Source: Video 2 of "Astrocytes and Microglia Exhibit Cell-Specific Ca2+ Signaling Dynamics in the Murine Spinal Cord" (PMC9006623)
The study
The authors use two-photon microscopy to record spontaneous calcium signals in astrocytes and microglia of the adult mouse spinal cord, in acute slices (ex vivo) and through a chronic window in anaesthetised mice (in vivo), with automated detection of active regions.

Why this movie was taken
It is an example recording of astroglia in the dorsal white matter of an acute longitudinal slice, 250 µm thick, on the day of preparation (label: "Astroglia WM ex vivo (d0)"). The mice carry tamoxifen-inducible GFAP-CreERT2 and a GCaMP3 reporter, so astroglia express this cytosolic calcium sensor (brighter when calcium rises). No stimulus is described. The single panel appears to be false-coloured by intensity, dark blue low and green to yellow or white high; the colour scale is not explained. 125 frames; the printed clock (min:s) runs from 00:00 to 04:50, about 2.3 s per frame. Scale bar 20 µm.

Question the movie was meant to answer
Does GCaMP3 fluorescence in these astroglia change over time without stimulation, and if so where, how often and over what extent?

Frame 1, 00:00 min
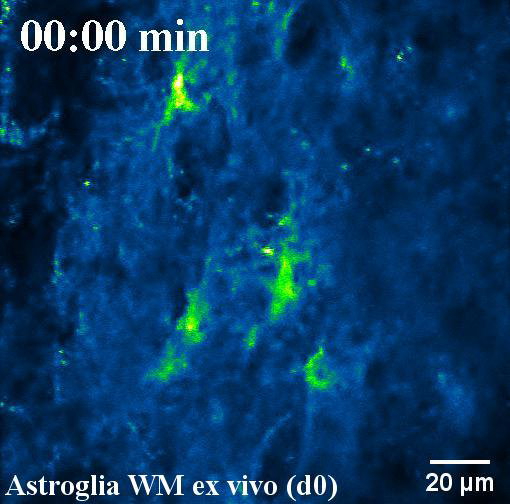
Astroglia of the spinal dorsal white matter live among bundles of myelinated axons, where they buffer potassium, clear transmitter and contact blood vessels. Their calcium can rise without a stimulus: in other astrocyte preparations, store release through IP3 receptors drives many large somatic events, while entry across the plasma membrane contributes to small ones in fine processes. GCaMP3 fills the cytosol and brightens as calcium binds, so the recording asks whether these cells signal on their own in a fresh slice, and whether events stay within a process, fill a cell or spread to neighbours.

At the start, about five cell bodies or thick proximal processes stand out from a dim meshwork, probably fine astroglial processes woven between unlabelled axons. One cell sends tapering branches from a bright soma; two others are drawn out roughly along the same axis, as expected of fibrous astrocytes lying along axon tracts. A ring about 10 µm across probably marks cytosol around a sensor-poor nucleus, though a process wrapping a small profile could look similar. Larger dark gaps may be vessels or unlabelled cells.

One frame cannot separate high calcium from strong sensor expression, and slicing injury could also raise calcium, so this is only the baseline.

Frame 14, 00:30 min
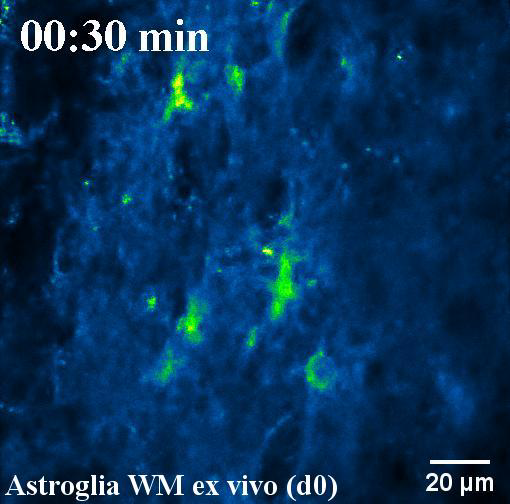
The astroglia are signalling without a stimulus, in small separate compartments and not as whole-cell or tissue-wide waves. Beside the branched cell, a patch of probable process or small soma brightens at about 00:21 and swells to roughly 6 by 9 µm by 00:30, so its calcium climbs over several seconds, slow enough to suggest store release, though entry across the membrane is also possible. Farther along the tract, a spot about 3 µm wide lights up at 00:14, is gone by 00:25 and is back at 00:30; recurrence at one site suggests a local microdomain that empties and recovers. A third spot, near an elongated cell, is bright only at 00:30.

The branched cell's long process brightens by about a quarter at 00:14–00:16, then falls below its starting level by 00:23, while its soma shows no such rise, so one process can signal without its cell body. The somata lose about a tenth of their signal by 00:30, and the meshwork and the ring somewhat more, without changing outline; this slow, shared fall could be bleaching or resting calcium settling.

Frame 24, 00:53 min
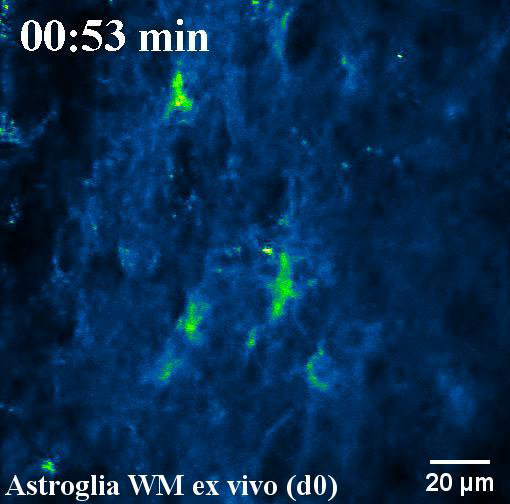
The astroglia clear their local calcium rises within seconds, and new ones start elsewhere, so activity stays asynchronous. The patch beside the branched cell, several seconds in rising, has mostly decayed by 00:35; both small spots also fade, probably as pumps return calcium to the stores or extrude it. The bright branched soma nearby shows no matching rise.

About 13 µm along the tract from the recurring spot, faint curved strands brighten by 00:42, peak near 00:44 over roughly 8 by 12 µm, and have mostly faded by 00:49, although a short stretch of the same outline is still active at 00:51. Several strands rising together suggest adjoining processes, or the rim of one cell, sharing an event. No signal crosses the gap from the earlier spot, so a travelling wave is unlikely. By 00:53 a distant site about 5 µm across has lit up, as has a thin strand just below the upper soma.

The ring, thicker on one side from the start, has dimmed to about 60% of its first brightness, faster than the meshwork around it; falling calcium, bleaching or focus drift could explain this.

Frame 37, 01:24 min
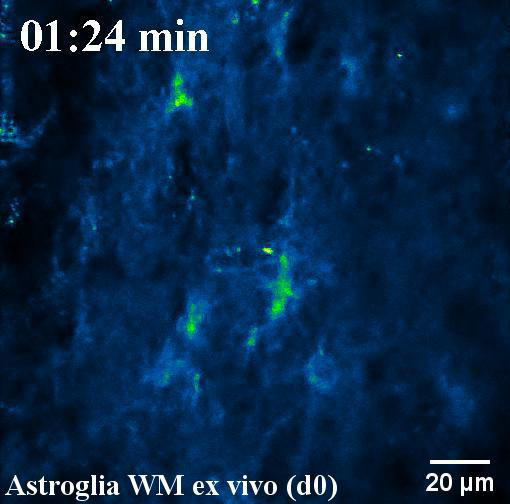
The astroglia keep producing brief, separate calcium events, each probably confined to a stretch of process, and one microdomain fires yet again. The distant site has shut off by 00:58. By then two other places have lit up: a spot a few micrometres across, about 20 µm from the nearest bright soma, and the far side of the curved outline that was active at 00:44. Along that outline, brightness passes from a remnant at 00:53 to a spot about 10 µm away at 00:58; calcium may have spread along a process or cell rim, or two microdomains may have fired in turn. Both sites are quiet by 01:03. At 01:07 the small spot that fired at 00:14 and 00:30 fires a third time at the same place, so it can reload and repeat while its neighbours stay quiet. Another spot flashes at 01:14, and at 01:24 a strand about 10 µm long brightens beside an elongated cell, whose own signal does not rise.

The ring's bright side loses another 30% over about 30 s, to a dim, nearly even outline, much slower than the brief events. The central soma loses only about 13%, so uniform bleaching alone is unlikely; slow calcium decline or focus drift fits better.

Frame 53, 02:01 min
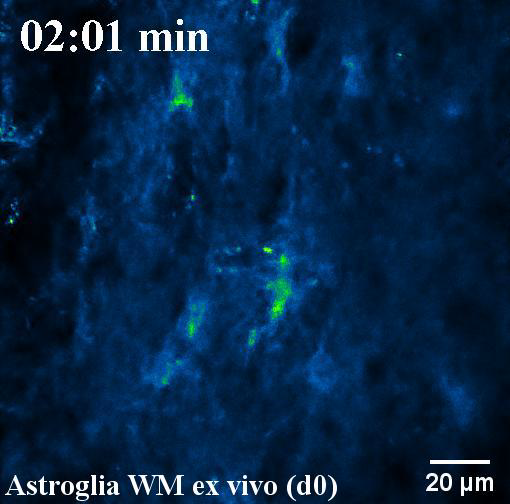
The astroglia stay locally active, and now a strongly labelled cell joins in, but only in part. The central cell's proximal process brightens sharply at 01:54 over about 4 µm, while its soma changes little, and it has largely subsided by 02:01. Calcium therefore probably rose and was cleared within one compartment without recruiting the cell body. About 15 µm away, a strand beside a dark, elongated profile is brighter at 01:49 and weaker by 01:54; the sequence could mean spread through a connected process, but no signal is seen crossing between them, so separate events remain possible.

Elsewhere, the strand lit at 01:24 is off by 01:31, and a small site near the upper branched cell appears by 01:49 and fades by 02:01. The very bright speck next to the active process persists throughout, so it may be autofluorescent material instead of a calcium event.

The ring's rim has faded almost to the level of its centre, which has hardly changed since 01:24; the gap that marked the nucleus is lost because the rim dimmed. Falling cytosolic calcium and focus drift would both do this.

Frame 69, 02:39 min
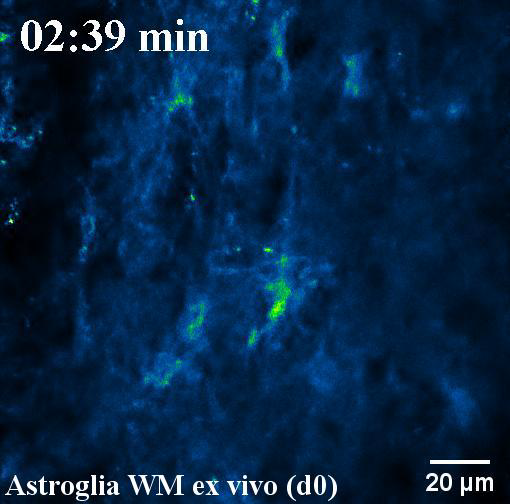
The astroglia reuse earlier sites as several local calcium rises come close together in time. A faint site about 12 µm from the upper branched cell's soma at 02:08 is bright by 02:10, and by 02:13 the curved outline roughly 50 µm away along the tract, active at 00:44 and 00:58, has lit again. By 02:20 the first is quiet, two sites between them are active and the far one persists; all have largely faded by 02:27. One of the middle sites is the small recurring spot, now firing for the fourth time. Because both ends fired before the middle, one wave travelling along the tract is unlikely. A shared trigger, such as ATP or transmitter released locally, is possible, but new events have been starting about every 5 s across the field, so this much bunching is expected by chance.

Near a distant elongated cell, a curved strand about 10 µm long brightens at 02:20 and fades by 02:32, again without a matching rise in that cell.

The cells farther up the tract brighten gradually by 02:39 while the upper branched soma dims. Slow calcium changes could do this, but several fine outlines sharpen too, so focus drift probably contributes.

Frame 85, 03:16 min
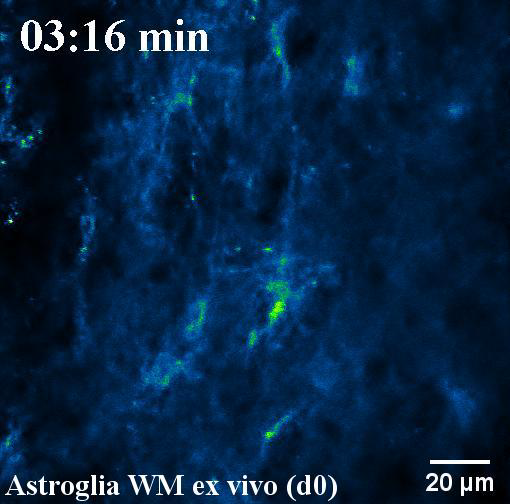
The astroglia keep reusing the same microdomains while new territories switch on. The small recurring spot fires again at 02:53 and 03:07, its fifth and sixth times, and the patch beside the upper branched cell that was bright at 00:30 fires again at 03:02, so these compartments can reload repeatedly. Between 03:05 and 03:09 three further places brighten: a strand below the central branched cell, a spot roughly 65 µm from it, and a cluster of strands about 30 µm beyond that spot. A shared trigger, such as axonal activity or released ATP, is possible, but independent sites at this event rate would bunch like this by chance, and no signal is seen crossing between them.

The sites clear calcium at different speeds. By 03:16 the spot is off and the distant cluster is fading, while the strand has fallen by only about a third from its 03:11 peak and still marks about 12 µm, thickest at one end and tapering like a process; longer release or slower extrusion could sustain it.

The labelled somata nearby show no matching rise and keep their outlines, so a focus shift is an unlikely cause.

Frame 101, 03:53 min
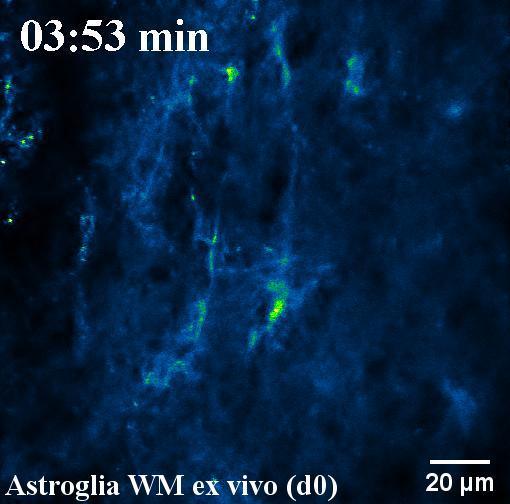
The astroglia now produce their longest and widest events so far, still without recruiting a neighbouring soma. The strand below the central cell rises a second time before its first rise has cleared: it thickens by 03:21 and peaks at 03:23–03:28, when fine twigs beside it also brighten, then shrinks by 03:35 and is gone by 03:42. Two overlapping rises spanning about 30 s, the second invading side branches, fit repeated regenerative store release, though prolonged entry is possible.

About 60 µm away, a branched process is faint at 03:28, bright over nearly 30 µm by 03:35 and at its peak near 03:42. Its trunk and branches rise and fall within about 2 s of each other, leaving a thin residue at 03:53. One branch tip, about 20 µm from the trunk, rises a frame later and dims a frame sooner, so calcium probably spread outward and reached the tip only weakly. The dim process running toward the central cell shows no comparable rise, and nothing crosses between the two events, so a travelling wave remains unlikely.

The small recurring spot fires again at 03:51, its seventh time. By 03:53 the patch beside the upper cell has also lit again over about 5 µm, after a shorter flash at 03:37.

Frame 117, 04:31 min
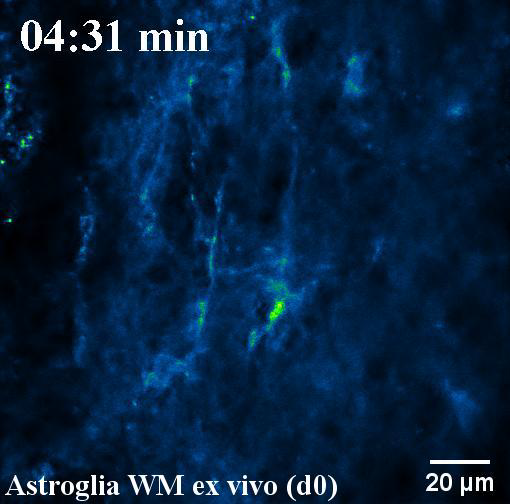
The branched process fires again, showing that one astroglial compartment can recharge and repeat a large event about 40 s after the first began. Its trunk stays faint until 04:05, is bright with its side twigs by 04:12, peaks near 04:19, lower than before, and is mostly dim by 04:31. Trunk and branches again fall within about 2 s of each other, and the same branch tip again rises late, consistent with spread outward. Between 04:19 and 04:24, the bright stretch extends about 5 µm toward the elongated cell along the tract, probably as calcium spreads within the process. At 04:31 a short stretch beyond another branch lights as the rest clears. The elongated cell's body and the process toward the central soma do not clearly rise, so the event still stops short of the somata. In optic-nerve glia, stores refill through store-operated calcium entry (PMC5585307), and such refilling could set the interval here, though a repeated axonal trigger would look the same.

The site between the upper cells also repeats: it is off at 04:00, back more weakly at 04:05, and gone by 04:19. At 04:24, two distal patches about 35 µm apart are lit together and vanish by 04:31; one is part of the strand active at 03:09–03:40. Shared trigger or chance overlap would both fit.

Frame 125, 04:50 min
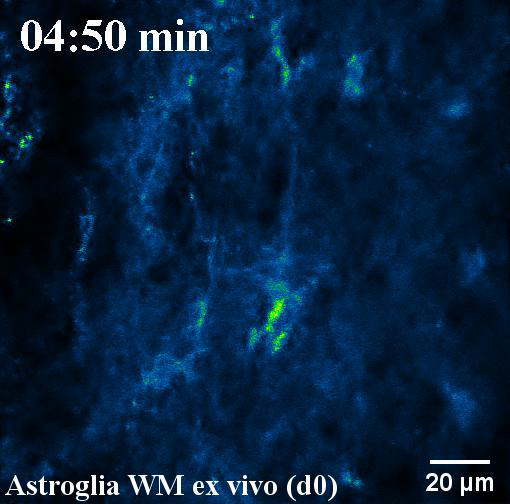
The central astrocyte starts a new local calcium rise just as the branched process finishes clearing its own. The branched process is back near its resting level by about 04:36, trunk and branches together, so its pumps have cleared the whole compartment in roughly 15 s. About 10 µm from the central soma, a strand roughly 9 µm long is faint at 04:33, bright by 04:38 and still bright at 04:50. This sustained rise suggests continued store release or entry. The soma's core brightens by about a tenth by 04:43, beyond its earlier fluctuation, while its far end does not; some calcium may have entered the cell body, but blurred light from the strand or focus drift could add to this, so recruitment remains unproven.

Farther away, a diffuse patch about 8 µm across appears by 04:43 and persists, probably in a process or a cell slightly out of focus.

Over nearly five minutes, these astroglia signalled repeatedly without an applied stimulus, in territories from a few to about 30 µm, and several sites fired again and again. No wave crossed the tissue, although slicing injury could have raised the rate.

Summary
Fibrous astrocytes of the spinal white matter run processes along axon tracts, and GCaMP3 in their cytosol reports calcium released from stores or entering across the membrane. Without a stimulus, these astroglia raised calcium again and again in small compartments, then cleared it, presumably by pumping it into stores or out of the cell. Several compartments repeated: one spot a few micrometres wide fired seven times (00:14, 00:30, 01:07, 02:20, 02:53, 03:07, 03:51), and a patch beside the upper soma fired at 00:30, 03:02, 03:37, 03:53 and 04:05. A process of the central cell fired at 01:54. The longest and widest events came later: a strand below the central cell rose twice between 03:09 and 03:40, and a branched process lit over nearly 30 µm at 03:35, then fired again at 04:12–04:19. A new strand near the central soma was still bright at 04:50, when the soma's core had risen by only about a tenth. No soma clearly joined an event, and no wave crossed the tissue. The resting signal of the meshwork fell by nearly 40% over the first 90 s and then levelled; slow soma changes, such as loss of the upper branched soma, are confounded by bleaching and focus drift.

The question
Yes: GCaMP3 fluorescence changes without an applied stimulus, mainly in probable processes and fine strands. Roughly 45–70 local events, depending on threshold, occur across the field of about 170 µm in 04:50, or one about every 5 s, with no clear change in rate between halves. Most last about 5–15 s and a few 20–30 s; extents run from about 3 µm to nearly 30 µm. The clearest frames are 00:14–00:35, 01:54, 02:10–02:20, 03:09–03:42 and 04:05–04:31; in the frames above, 03:53 shows a site that is quiet at 02:39. The movie answers "whether" clearly, but "where" and "how often" only partly: it is one plane of one slice, with focus drift, possible bleaching, no event count per cell and possible slicing injury.

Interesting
1. Some sites are hot spots. One microdomain fired seven times at irregular intervals of about 14–70 s, and the branched process repeated after about 40 s. Store refilling may set how soon a site can fire again; white-matter glia of the optic nerve refill stores through store-operated entry (PMC5585307). The repeats are clear, but the mechanism is a guess. Test: faster imaging with store depletion, a block of store-operated entry, or IP3-receptor loss.

2. Separate sites lit almost together at 02:10–02:20, 03:05–03:09 and 04:24, with nothing visible crossing between them. Yet event starts in this movie bunch no more than randomly shuffled times would, so independent sites suffice and a shared trigger such as axonal activity or ATP is not needed. One short recording could miss weak coupling. Test: longer recordings, then block action potentials with tetrodotoxin or purinergic receptors with antagonists.

3. Large events stopped short of the somata, as at 01:54 and 04:19, while within the branched process trunk and branches rose and fell almost together and one distal tip lagged. A process may work as one unit largely independent of its cell body, with moderate confidence, because out-of-plane links and dim soma responses could be missed. Test: volumetric imaging of sparsely labelled cells with a brighter sensor, and uncaging IP3 in one process.

